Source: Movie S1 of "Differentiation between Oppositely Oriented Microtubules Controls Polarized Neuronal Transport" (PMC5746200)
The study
The authors develop an imaging method in which purified, fluorescent kinesin motors are added to the extracted and fixed cytoskeleton of a cell and tracked one by one, to map microtubules and their orientation. They apply it to cell lines and to cultured rat hippocampal neurons.

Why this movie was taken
The method needs several minutes of recording, and any microtubule movement in that time would blur the final image, so the preparation was followed in real time. The movie shows one COS7 cell (monkey cell line) expressing mCherry-tubulin, which labels microtubules; they appear dark on a light background. Single panel. The words "Extraction" and "Fixation" printed in the frames refer to the treatments. In the methods, extraction buffer (1 M sucrose, 0.15% Triton-X detergent, 37°C) is applied for 1 min, then an equal volume of fixation buffer (2% paraformaldehyde) is mixed in for 1 min; it is not stated that this movie used exactly these times. Frame interval and scale bar length are not given.

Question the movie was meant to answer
What, if anything, happens to the microtubules of a cell during detergent extraction and chemical fixation?

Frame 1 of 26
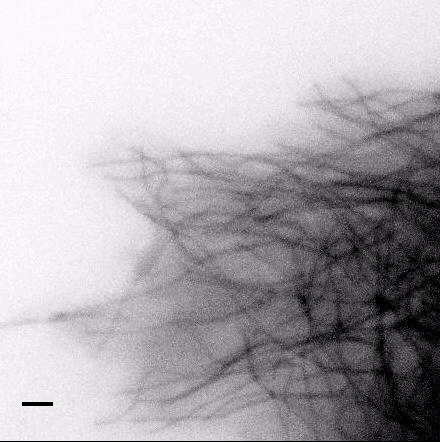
This COS7 cell builds its microtubules from αβ-tubulin dimers, and some of those dimers carry mCherry, so the label reports both assembled polymer and the free dimers dissolved in the cytosol. In living fibroblast-like cells the two pools exchange constantly: plus ends, mostly facing the periphery, grow by adding GTP-tubulin and shrink when they lose their cap, while motors and actin flow bend and slide the lattice. Detergent should open the plasma membrane and let free dimers escape, removing the supply for growth; without protection, polymer could then depolymerize or drift before aldehyde crosslinks it. The experiment asks whether the network keeps its arrangement through both steps.

The cell appears still intact, since no treatment label is printed yet. Microtubules run from the dense, thick cell interior into the thin lamella, curving and crossing, with several ends near the margin and one thin process reaching outward. A diffuse signal fills the spaces between them and stops near the cell edge, as expected for unpolymerized mCherry-tubulin held in by the membrane, though out-of-focus microtubules probably add to it in the thicker interior. Some thicker, darker strands are probably bundles or overlapping microtubules. One frame cannot show whether ends are growing or shrinking.

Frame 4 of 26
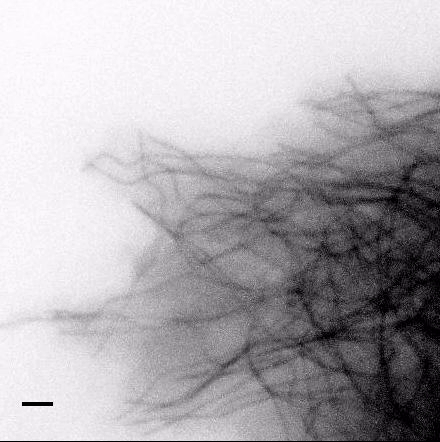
The microtubule network is behaving as a living one: individual ends gain and lose length while shafts bend and shift. No treatment label has appeared, and the diffuse tubulin signal still fills the lamella, so the membrane probably still holds in the dimers that feed growth.

Beneath the upper margin, one microtubule lengthens toward the edge frame by frame until its end meets a neighbour's, as expected for plus-end growth, though motor-driven sliding could add to the advance. Other ends withdraw: a short microtubule in the upper lobe and the end along the concave edge pull back early, whereas a long one in the lower lamella retreats only in the last step. These unsynchronized changes fit dynamic instability.

At the protruding corner, a nearly straight microtubule becomes wavy while its end stays near the margin, suggesting compression between the cell edge and growth, motor forces or inward actin flow. This is the baseline motion against which extraction must be judged.

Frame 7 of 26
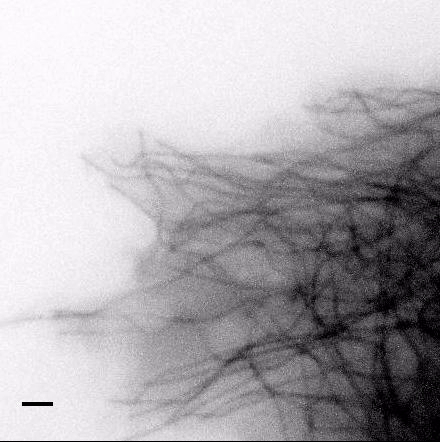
The cell is still remodelling its microtubules. No treatment is announced and the diffuse tubulin signal persists, so free dimers are probably still available.

At the protruding corner, the buckled microtubule loses contact with the tip: its wave fades, leaving a short hooked end farther back, while another microtubule now runs nearly straight to the tip. Catastrophe and shortening would remove the compression suggested earlier, though sliding or bending out of focus could also contribute. Along the concave edge, a microtubule reaches farther toward this corner, then in the last step bends sharply around the notch. Growth or sliding could extend it, and the margin or its actin cortex probably deflects it.

In the upper lobe, the end that poked outward shortens or folds back, and a curved segment now follows the margin. Deeper inside, a looped strand opens into a straighter diagonal within the first steps, so forces act on shafts as well as ends, probably from motors and cytoplasmic flow.

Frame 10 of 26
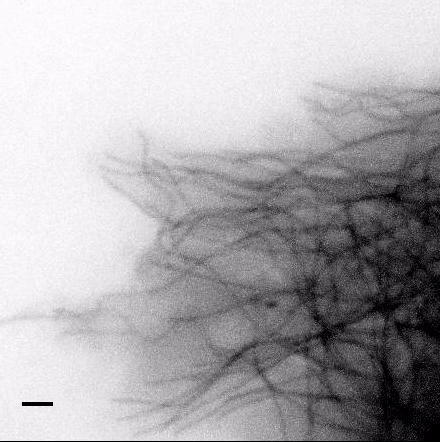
The cell keeps turning over and bending its microtubules, still with no treatment label and with diffuse tubulin signal throughout the lamella. At the protruding corner, the microtubule that reached the tip holds for one step, then retreats over the next two, as expected after catastrophe, though backward sliding is possible. A neighbouring end straightens and reaches outward just behind the tip, so contact with this edge is transient. In the upper lobe, another microtubule extends along the margin by the last two frames, probably by plus-end growth.

At the base of the thin process, a smooth, thick strand becomes wavy and its inward continuation bows. Compressive forces from motors, actin flow or growth against an obstacle could buckle it; separation of overlapping microtubules may explain its thinning. Deeper in, a compact tubulin-rich spot appears and persists, possibly a tightly curled or steeply tilted microtubule, though its identity is unclear. Shafts and ends thus remain mobile before extraction.

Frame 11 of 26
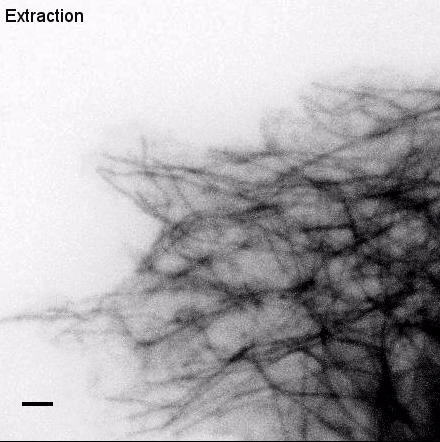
The cell has probably just met the extraction buffer, which displaces its microtubules before most free tubulin has left. As the "Extraction" label appears, the network changes more than in any earlier single step. Filaments gather into a dense strand along the concave notch, the curved lower strand behind the thin process is drawn into a point, and several interior shafts lie elsewhere or look thick and smeared. Water leaving toward 1 M sucrose could shrink the cytoplasm and press filaments together; plant microtubules also become wavy and bundled in hyperosmotic medium (PMC4844282). Buffer flow, or living motion during an unrecorded gap, could look the same. The corner, upper lobe and process keep their microtubules, so wholesale depolymerization is not evident.

The diffuse mCherry-tubulin signal clears only unevenly. Pale gaps between interior filaments lose about a fifth of it, while the thin lamella below the process keeps nearly all. The membrane therefore probably still holds most dimers, although detergent may have begun to open it; overall brightness is held constant between frames, so absolute loss cannot be read. Beside the upper lobe, a broad faint band arches outward where weak haze already lay. It is softer than a microtubule and may be a membrane bulge containing free tubulin.

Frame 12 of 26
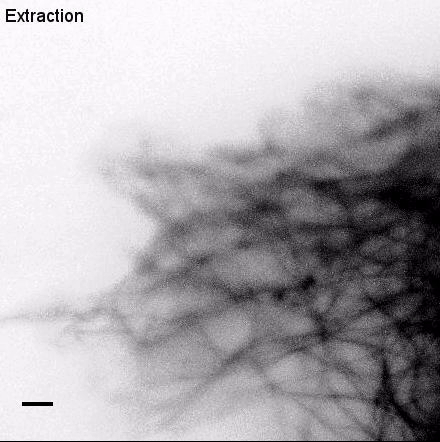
The microtubule network holds the displaced arrangement it took when extraction began, with no sign of collapse or mass disassembly. The dense strand along the concave notch, the pointed bend behind the thin process, the arching band beside the upper lobe, the interior crossing point and the wedge-shaped bundle below it all stay nearly in place. Whatever pushed the filaments there has therefore neither reversed nor gone further, and the polymer probably remains attached to the substrate-bound cytoskeleton and to neighbouring filaments.

Microtubules at the protruding corner and upper lobe turn into broad smears while some deeper interior ones become clearer, so the focal plane has probably moved upward into the thicker cell body. The different pattern of interior strands may therefore be another layer of the network rather than rearrangement. Fine ends in the lamella cannot be scored for shortening here.

The interior gaps fill with haze again, most likely out-of-focus polymer light, since escaped dimers would not re-enter. Haze in the thin lamella below the process has still barely fallen, so most free tubulin is probably still inside the cell.

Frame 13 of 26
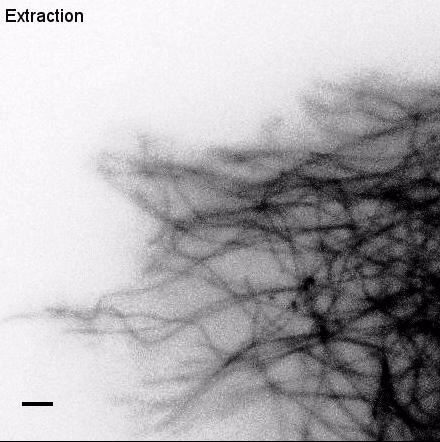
The membrane has probably now opened fully enough for free tubulin to leave, and the displaced network springs partly back. The diffuse mCherry-tubulin signal in the thin lamella below the process, nearly unchanged through the first extraction frames, falls by about a third in this step. Out-of-focus light contributes to haze elsewhere, but this thin region was equally hazy when sharply focused in the living cell, so dimer escape is the better explanation there.

At the concave notch, the dense strand disperses into separate filaments, and the rounded gap beside it is again framed much as before extraction. The pointed bend behind the thin process relaxes into a smooth curve, while the strand above it keeps a sharp kink. The notch and process now resemble the last living frame more than they resemble the start of extraction. Sucrose entering through the permeable membrane could remove the osmotic squeeze and let elastic filaments recoil, although buffer flow or tilt could contribute.

The interior crossing point, its tubulin-rich spot and the wedge-shaped bundle stay put, so only part of the network moved. Other filaments resolve largely through refocusing. Ends at the protruding corner and upper lobe remain soft, so modest shortening there cannot be excluded.

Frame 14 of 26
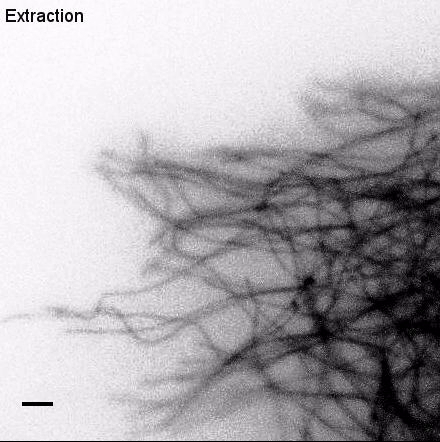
The extracted microtubules now appear almost motionless. The strands along the concave notch, the interior crossing point, the rounded gap and the tubulin-rich spots keep their positions, and the sharp kink at the base of the thin process stays in place. Before extraction, ends advanced or withdrew and shafts bent over similar numbers of frames, so this stillness suggests that growth and motor-driven movement have largely stopped. Loss of free tubulin, GTP and ATP through the opened membrane would explain that, while the concentrated sucrose probably helps to slow disassembly.

Filaments at the protruding corner and thin process are sharper, while the wedge-shaped bundle is softer, which fits focus returning toward the thin lamella rather than new assembly. The corner's strands still reach its tip, and the short spur beside it persists, arguing against extensive end shortening there. The upper lobe remains too soft to judge small losses.

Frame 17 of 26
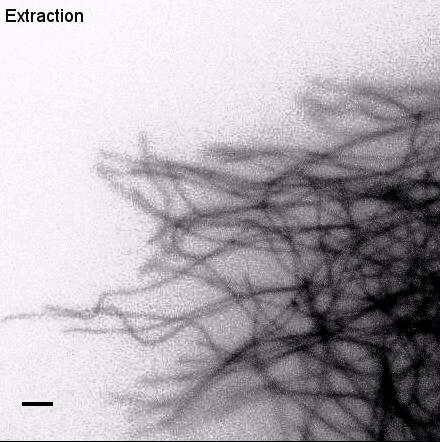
The extracted network stays essentially fixed in place, with neither general disassembly nor drift. Across these steps the junction beside the concave notch, the rounded loop next to it, the interior crossing point and the thin process keep their paths. The protruding corner's strands and its short spur show no clear retreat, and the ends in the lower lamella remain at about the same reach. Sustained stillness before any fixation label suggests that the extraction conditions themselves preserve the lattice and stop active movement, probably helped by sucrose and by attachment to the residual cytoskeleton, rather than aldehyde doing so.

One exception is the compact tubulin-rich spot near the interior crossing point, which weakens after the first step and stays weaker. Filaments of the thin process look crisper over the same period, so focus has probably moved away from a curled or tilted microtubule lying higher up; local loss of tubulin remains possible. The upper lobe's ends are still too soft to rule out small losses.

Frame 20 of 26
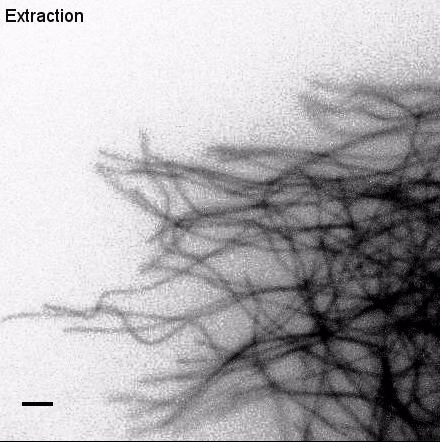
The extracted network still holds together without growth or general disassembly, and no fixation label has appeared. The protruding corner keeps its spur and its reach, the kinked thin process stays in place, and the main interior junctions do not drift. Upper-lobe filaments become sharper and extend about as far as before, so large end losses there now look unlikely, though shortening earlier in extraction remains possible.

A compact tubulin-rich spot beside the interior crossing point persists for one step, then disappears in the next and does not return. Fine filaments remain visible where it sat, so this is not local network collapse. It may have been a loosely held, curled microtubule or aggregate that washed away; a focus shift remains possible because other filaments sharpen too. Near the concave notch, a few thin shafts change slightly in curvature or separation, perhaps through residual flexing of unanchored stretches, but refocusing of overlapping microtubules could produce the same appearance.

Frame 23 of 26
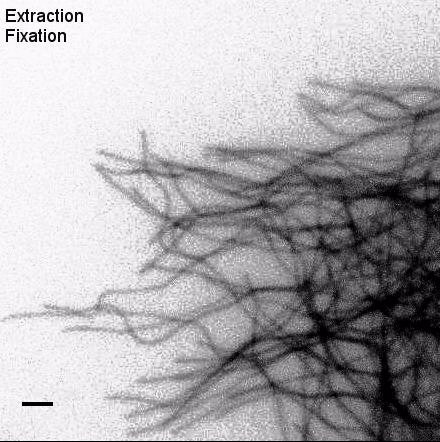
Fixation begins on a network that had already stopped moving, and the aldehyde causes no visible collapse, retraction or drift. As the "Fixation" label appears, ends at the upper lobe and lower lamella become crisp and reach as far as their softer outlines did before. The corner's spur, the kinked process and the interior crossing point also hold their places. Paraformaldehyde is probably bridging lysines within tubulin and to neighbouring proteins, locking the lattice to the residual cytoskeleton. The frames cannot show crosslinking itself, because extraction had already produced this stillness.

The interior mesh above the crossing point changes in the first step but largely regains its earlier pattern by the last. This reversal indicates a focus shift, probably from adding fixative, rather than filaments moving and returning. The clearer upper-lobe ends strengthen the case against large losses during late extraction. The lost tubulin-rich spot does not reappear despite the refocusing, which modestly favours its having detached.

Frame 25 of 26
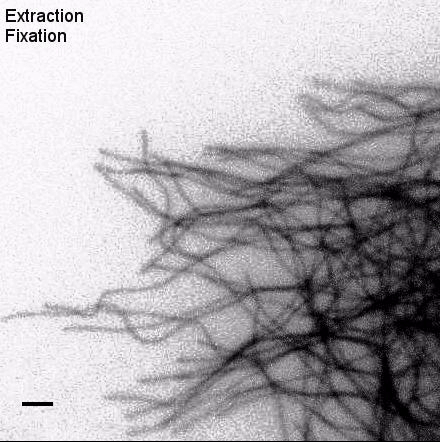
The network stays locked in place under fixative, with no growth, retraction or collapse. Ends in the lower lamella, including the short isolated ones, keep their reach. The forked thin process, the spur at the protruding corner, the rounded gap and the interior crossing point also hold their arrangement. Living ends gained or lost clear lengths over a similar number of frames, so dynamic instability and motor-driven bending have evidently not resumed. By now, aldehyde crosslinks are probably accumulating within the lattice and to the residual cytoskeleton, making permanent an arrangement that extraction had already stilled.

Where strands converge beside the concave notch, the meeting point looks slightly different from the first step onward. Unanchored shafts may still flex a little there, but overlapping filaments at a new focal depth could look the same. The upper-lobe ends and the spur soften by the last step while their paths persist, so this is probably defocus rather than loss of tubulin.

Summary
This COS7 cell maintains a network of mCherry-tubulin microtubules that exchanges dimers with the cytosol while motors, actin flow and growth against the margin probably bend the shafts. In frames 1–10, individual ends lengthened and withdrew independently, as in dynamic instability. A microtubule at the protruding corner buckled and lost contact with the tip, and the thin process became wavy. When extraction was announced (frame 11), filaments crowded along the concave notch and changed course behind the process, perhaps because 1 M sucrose shrank the cell. They held that shape through frame 12, although defocus hid ends. In frames 13–14 the notch and process relaxed partly back while the lamella's diffuse tubulin fell to less than half, as expected when the membrane opens. From about frame 14, growth and bending had almost ceased, probably because tubulin, GTP and ATP were lost while sucrose and residual attachments preserved polymer. A tubulin-rich spot vanished at frame 19. Fixation, labelled from frame 21, brought no collapse or renewed movement through frame 25; frame 26 repeats frame 25. Real times cannot be given because the frame interval is unknown.

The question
The microtubules stop their living dynamics during extraction and largely keep their arrangement through fixation. The movie answers this partly to clearly: clearly for the main network, less so for fine ends and the first moments of detergent. Frames 1–10 give the moving baseline, frames 14–20 show stillness before fixative, and frames 21–25 show preservation afterwards. The fixed network resembles the last living frame about as closely as living frames three steps apart resemble each other. Preservation is not perfect: extraction transiently displaces filaments in frames 11–12, recovery is only partial, and small changes follow. Defocus hides modest early shortening. One cell cannot show how general this is, nor separate the effects of sucrose, attachment and loss of nucleotides.

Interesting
1. Filaments at the notch and behind the process were displaced in frames 11–12 and partly recoiled by frame 13, as diffuse tubulin fell. A broad faint band beside the upper lobe appeared in frame 11 and was gone by frame 14. Hyperosmotic shrinkage followed by membrane opening could explain both, the band being a membrane bulge containing free tubulin. Confidence is moderate to high for displacement and recovery, and low for the cause. Sucrose without detergent, detergent without sucrose, and a membrane marker would test it.

2. The thin process, smooth in frame 1, is wavy by frame 10 and keeps sharp kinks from frame 13 through frame 25. Extraction may therefore retain compression-induced shapes through lateral anchoring, or the lattice may be damaged at the kinks. Confidence is high for persistence and low for the cause. Laser cutting after extraction would show whether kinks relax, and electron microscopy could reveal lattice defects.

3. A junction of thin interior strands changes between frames 20 and 22, as fixation begins, and remains different in frame 25, while neighbouring crossings stay put. Anchoring may vary along individual microtubules, or a new focal depth may reveal another overlapping strand. Confidence is moderate for the change and low for the explanation. Tracking fiducial marks on microtubules in volumetric images alongside labelled actin or intermediate filaments would test it.

